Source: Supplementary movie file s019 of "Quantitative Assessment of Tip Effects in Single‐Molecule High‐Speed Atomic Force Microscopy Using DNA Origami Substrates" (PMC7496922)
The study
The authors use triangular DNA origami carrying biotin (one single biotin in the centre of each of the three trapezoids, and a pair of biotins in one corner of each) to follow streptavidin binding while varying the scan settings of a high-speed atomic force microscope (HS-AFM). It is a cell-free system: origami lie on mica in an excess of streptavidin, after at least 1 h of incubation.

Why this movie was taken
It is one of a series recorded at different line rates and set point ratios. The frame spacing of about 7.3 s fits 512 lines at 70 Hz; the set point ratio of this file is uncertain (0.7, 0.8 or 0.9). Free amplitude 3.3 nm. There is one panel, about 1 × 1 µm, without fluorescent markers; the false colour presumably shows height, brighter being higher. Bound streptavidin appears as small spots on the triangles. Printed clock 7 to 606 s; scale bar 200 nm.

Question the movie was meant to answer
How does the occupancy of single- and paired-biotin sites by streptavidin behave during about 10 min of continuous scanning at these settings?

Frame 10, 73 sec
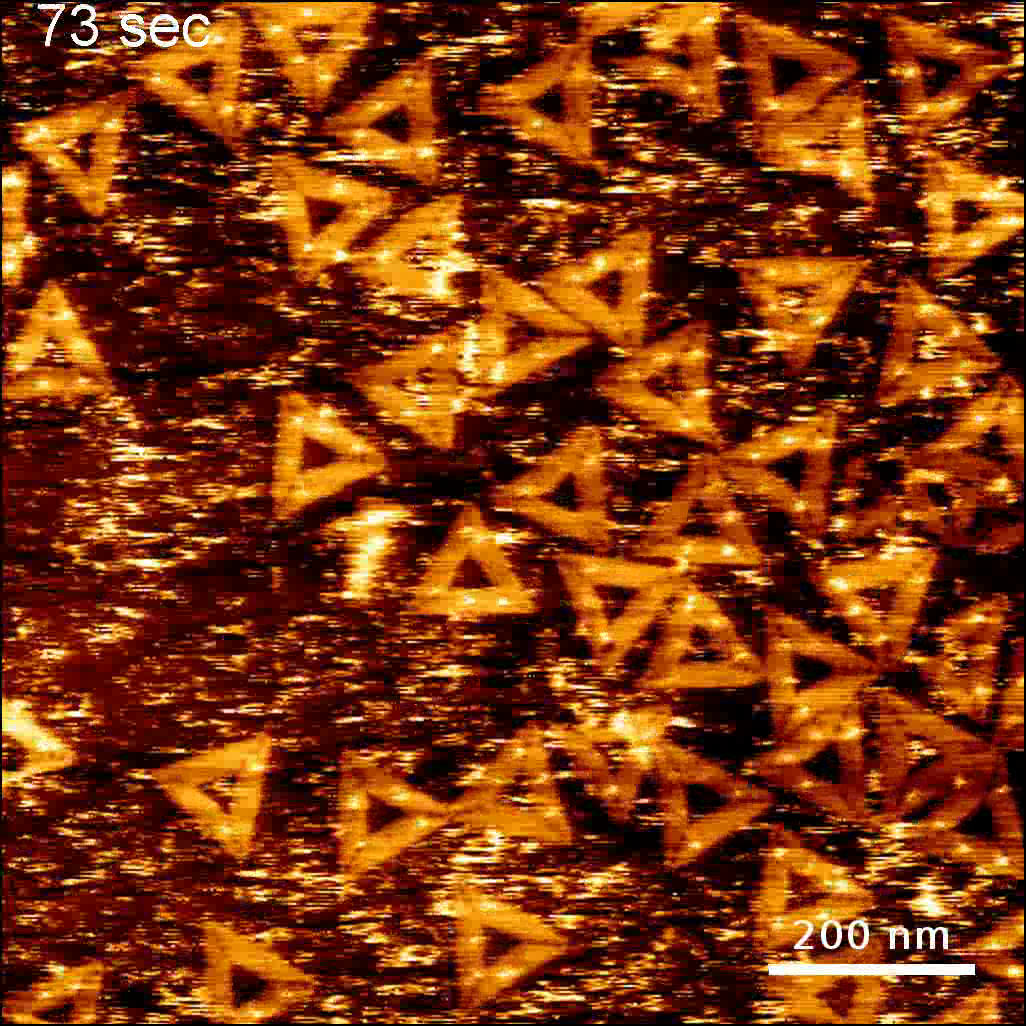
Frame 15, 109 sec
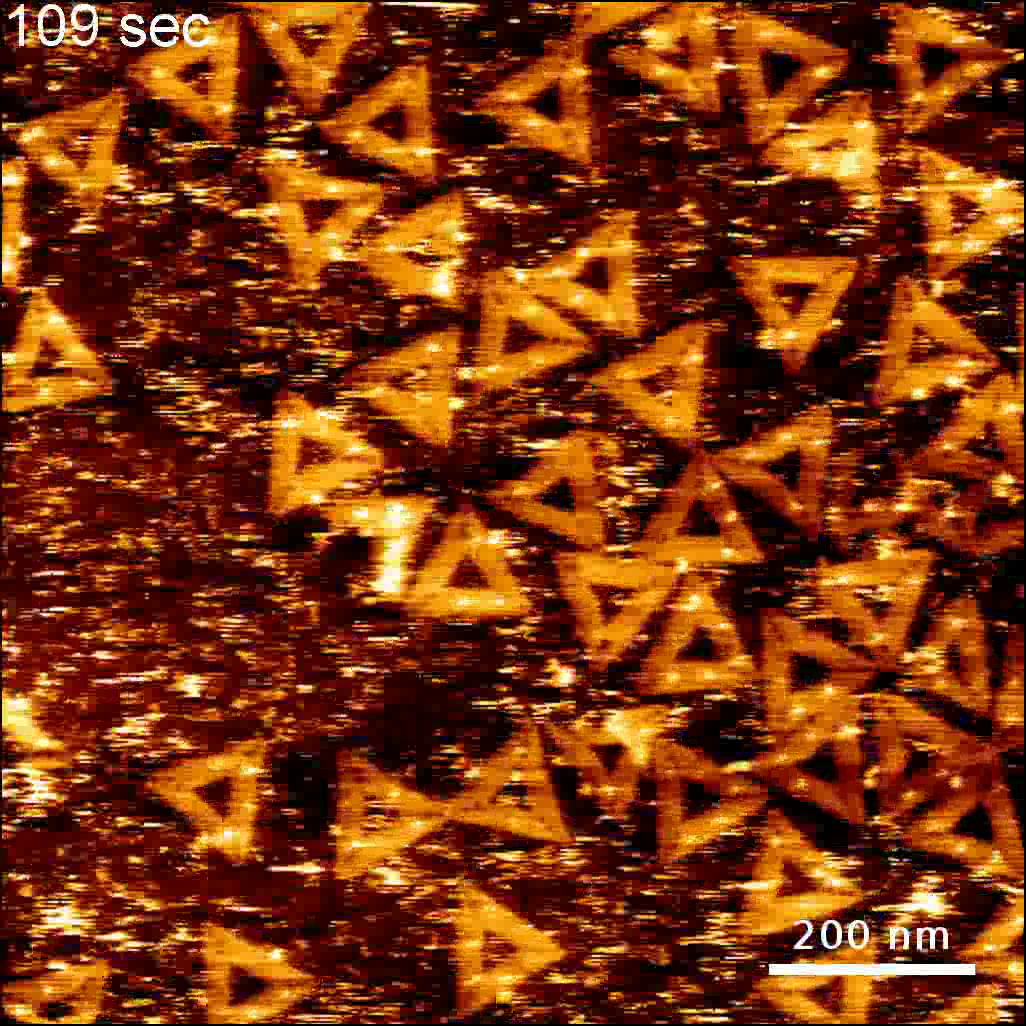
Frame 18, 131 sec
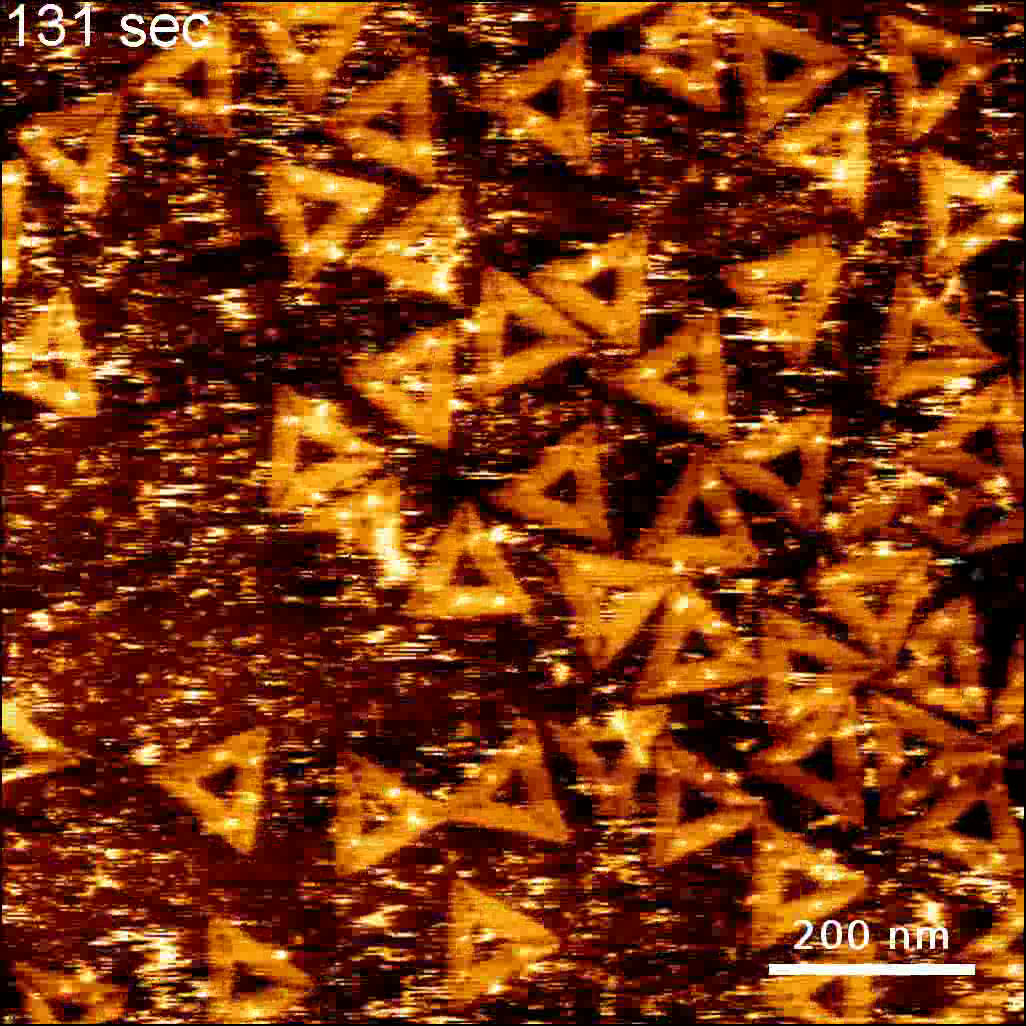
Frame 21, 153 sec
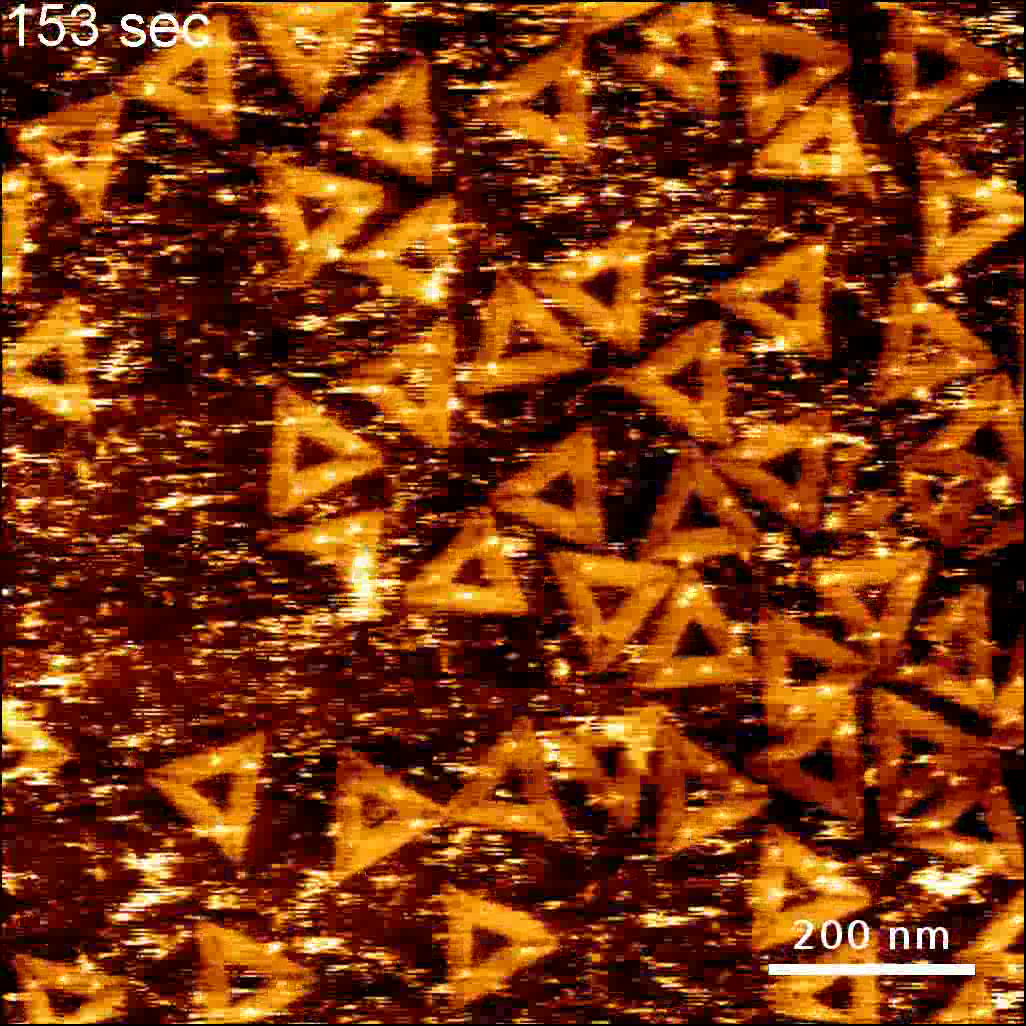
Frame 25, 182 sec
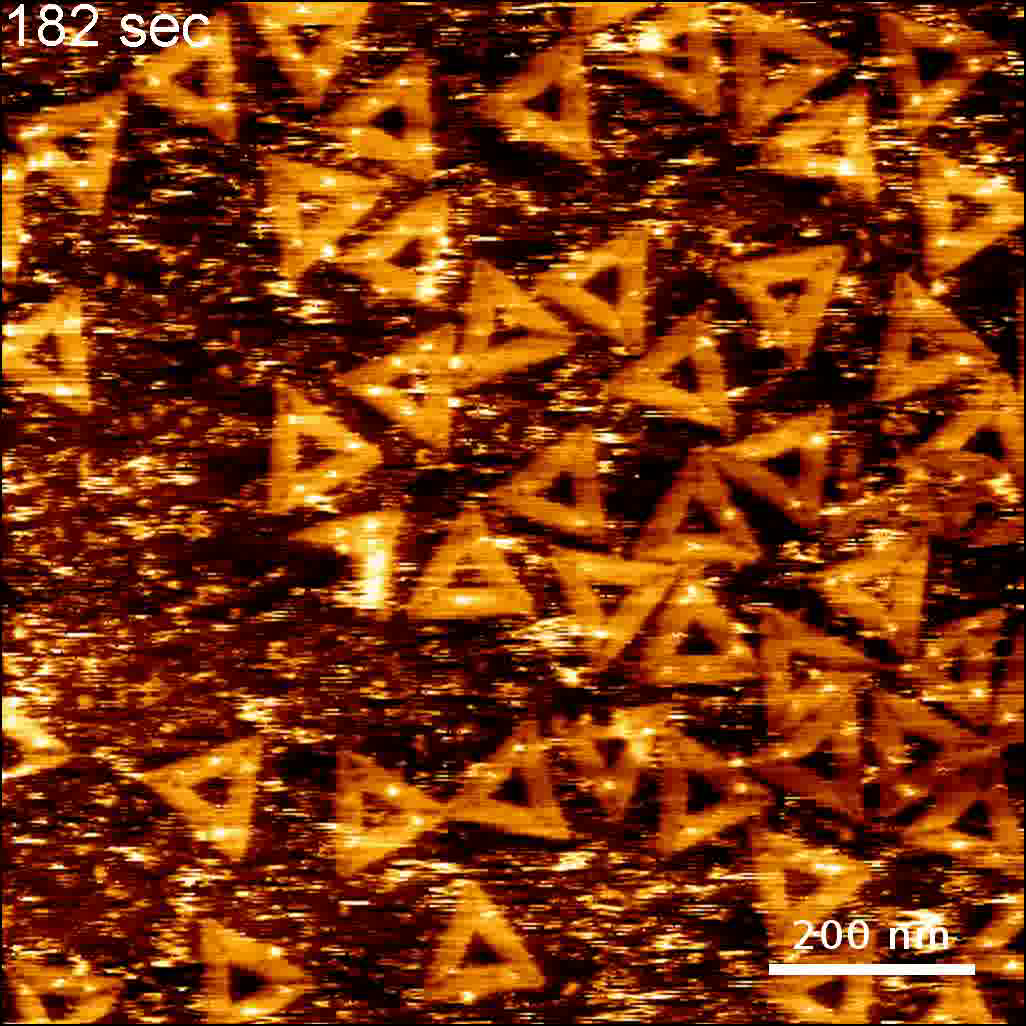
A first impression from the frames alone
Emptied lone sites barely refill although streptavidin is supplied in excess. The notes find lone positions at background by the last two minutes, with only a few refills (the lower-left triangle's upper arm from 80 s, one arm near the right edge from 548 s). Streptavidin is known to capture biotin quickly, so in excess protein an intact empty site should often refill within minutes. Possible explanations are that free protein has been depleted onto the mica, that the tip removes each new arrival before it is imaged, or that many sites have been destroyed because the tip pulled out the biotin or its staple. The refilled lower-left site shows that at least some losses leave a working biotin. The free concentration in this run is not given, so the expected refill rate is unknown.

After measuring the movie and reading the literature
Refilling depends on handedness of imaged DNA triangle
Lone biotin sites emptied during scanning refilled about six times more slowly on 13 DNA triangles seen in one handedness than on 7 mirror-image triangles in the same movie, so running out of streptavidin does not explain the scarce refilling, but the cause of the difference was not tested.

What could not be tested comes first: no movie has a scan pause or added streptavidin, so why a site stays empty is inferred.

The first reader saw lone-biotin sites lose streptavidin and hardly refill. I scored 60 lone, 60 pair and 60 null positions on 20 tracked triangles. Lone occupancy falls from about 0.7 to 0.3 while pair sites stay near or above 0.7. But 33 of 47 early-filled, then emptied lone sites refill at least once, so 'barely refill' is not true of the pool.

Two populations are hidden in it. Triangles appear in two mirror-image layouts, most simply the same structure on opposite faces (inference). Lone sites on 13 'normal' triangles refill at 0.14 per 100 s of empty time, those on 7 'mirror' triangles at 0.84 (ratio 6.1, bootstrap 3.5-11.8). All 7 mirror triangles have five or more refills, against 1 of 13 normal. The reader's description fits the normal class, where up to a quarter of the scored refills may be background (null rate 0.04).

With handedness taken from pair sites alone, late occupancy splits the same way in s018 (above 0.4 in 12 of 16 mirror, 0 of 8 normal) and s017 (7 of 8, 2 of 11). Refill counts per triangle differ in s018 but not in s017 (p=0.55).

Depletion of protein is unlikely, since mirror triangles refill in the same liquid to the end. General site destruction is unlikely, since 17 of 18 emptied mirror sites refill. Destruction limited to normal triangles is not excluded: 10 of 39 lone positions were never filled and 13 of 29 emptied ones never refilled, although one slow rate would predict 14.9 (same traces, not independent).

Slower capture on one face is my leading account, at about 55%. Against it: loss is also lower in the mirror class in all three movies, mirror blinking may be protein moving out of view, mirror contrast starts nearer the threshold, and pair sites show the opposite order in refilling.

The source paper reports slow refilling and attributes it to the tip. Fig. S1 identifies this run as SR 0.7, 70 Hz. I found no handedness split in its text, Figs 1, 2, 5 or S1-S9; Figs 3 and 4 (50 Hz) were read as captions only. Fig. 2 and Fig. S6 seem to carry permuted labels. The nearest other paper opened changes the linker, not the face (PMC11475364).

Decisive tests: refill counted by handedness after a scan pause, and biotins moved to the opposite face, which should swap the classes.

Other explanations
1. Free streptavidin depleted (about 3%): against, lone sites on the 7 mirror triangles refill at 0.74-0.99 per 100 s to the end. Methods: 1 ml of 20 nM, i.e. 20 pmol (arithmetic mine). Bulk concentration was not measured.
2. Site destruction by the tip (about 12% as main cause): against it as a general cause, 17 of 18 emptied mirror sites refilled. Destruction confined to the normal layout is not excluded: 13 of 29 emptied sites never refilled, 10 of 39 were never filled, and part of the few refills may be false.
3. Tip removes arrivals before they are imaged (about 10%): events under ~20 s are missed. Arrivals that are seen last a median of 66 s (normal) and 80 s (mirror).
4. Blinking without exchange in the mirror class, e.g. protein held under the origami (about 15%): for it, lower early contrast (61 against 76); not separable here.
5. Analysis artefact (about 5%): for it, mirror contrast lies nearer the threshold; against, null positions agree between classes, pair-only handedness gives the same split in s018 and s017, and five threshold sets agree.

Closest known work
Nearest opened, other than the source: PMC11475364 (opened at passages), HS-AFM of streptavidin on rectangular origami. Monodentate in-plane linkers: 23% constant-off, 68% fluctuating; protruding dT7 linkers: 7% and 88%, with rebinding helped by excess protein. Same: presentation of the biotin goes with different on/off dynamics. Left as new: one construct showing two behaviours according to its imaged handedness.
PMC7496922 (source, opened): loss, slow re-binding, steady state; no handedness split found.
PMC12257290 (opened at passages): bidentate sites used as markers of 'orientation and adsorption geometry'; no face-dependent rebinding in those passages.
PMC12643347 (not opened; abstract opening only): landing orientation of a chiral origami on mica appears as mirror images; supports reading mirror images as opposite faces.

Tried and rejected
- Phase correlation for drift and a first script that errored were replaced by limited cross-correlation.
- A first site map with inset coordinates and a single handedness gave falsely low occupancy (lone 0.05, pair 0.25) and contaminated nulls; discarded.
- Main-movie handedness used pair plus early lone signal, slightly circular; s018 and s017 used pair only, but the main movie was not rerun that way.
- Per-triangle refill counts in s017: no significant difference (p=0.55).
- Pair sites: the normal class refilled more often in s018 and s017 (1.45 against 0.18; 1.03 against 0.16 per 100 s), the opposite of lone sites; in the main movie 0.59 against 0.42. Few events, not tested; a simple 'one face is less accessible' account does not predict it unless lone and pair linkers differ in exit.
- Late filling of the triangles' central hole and spots in it not pursued.

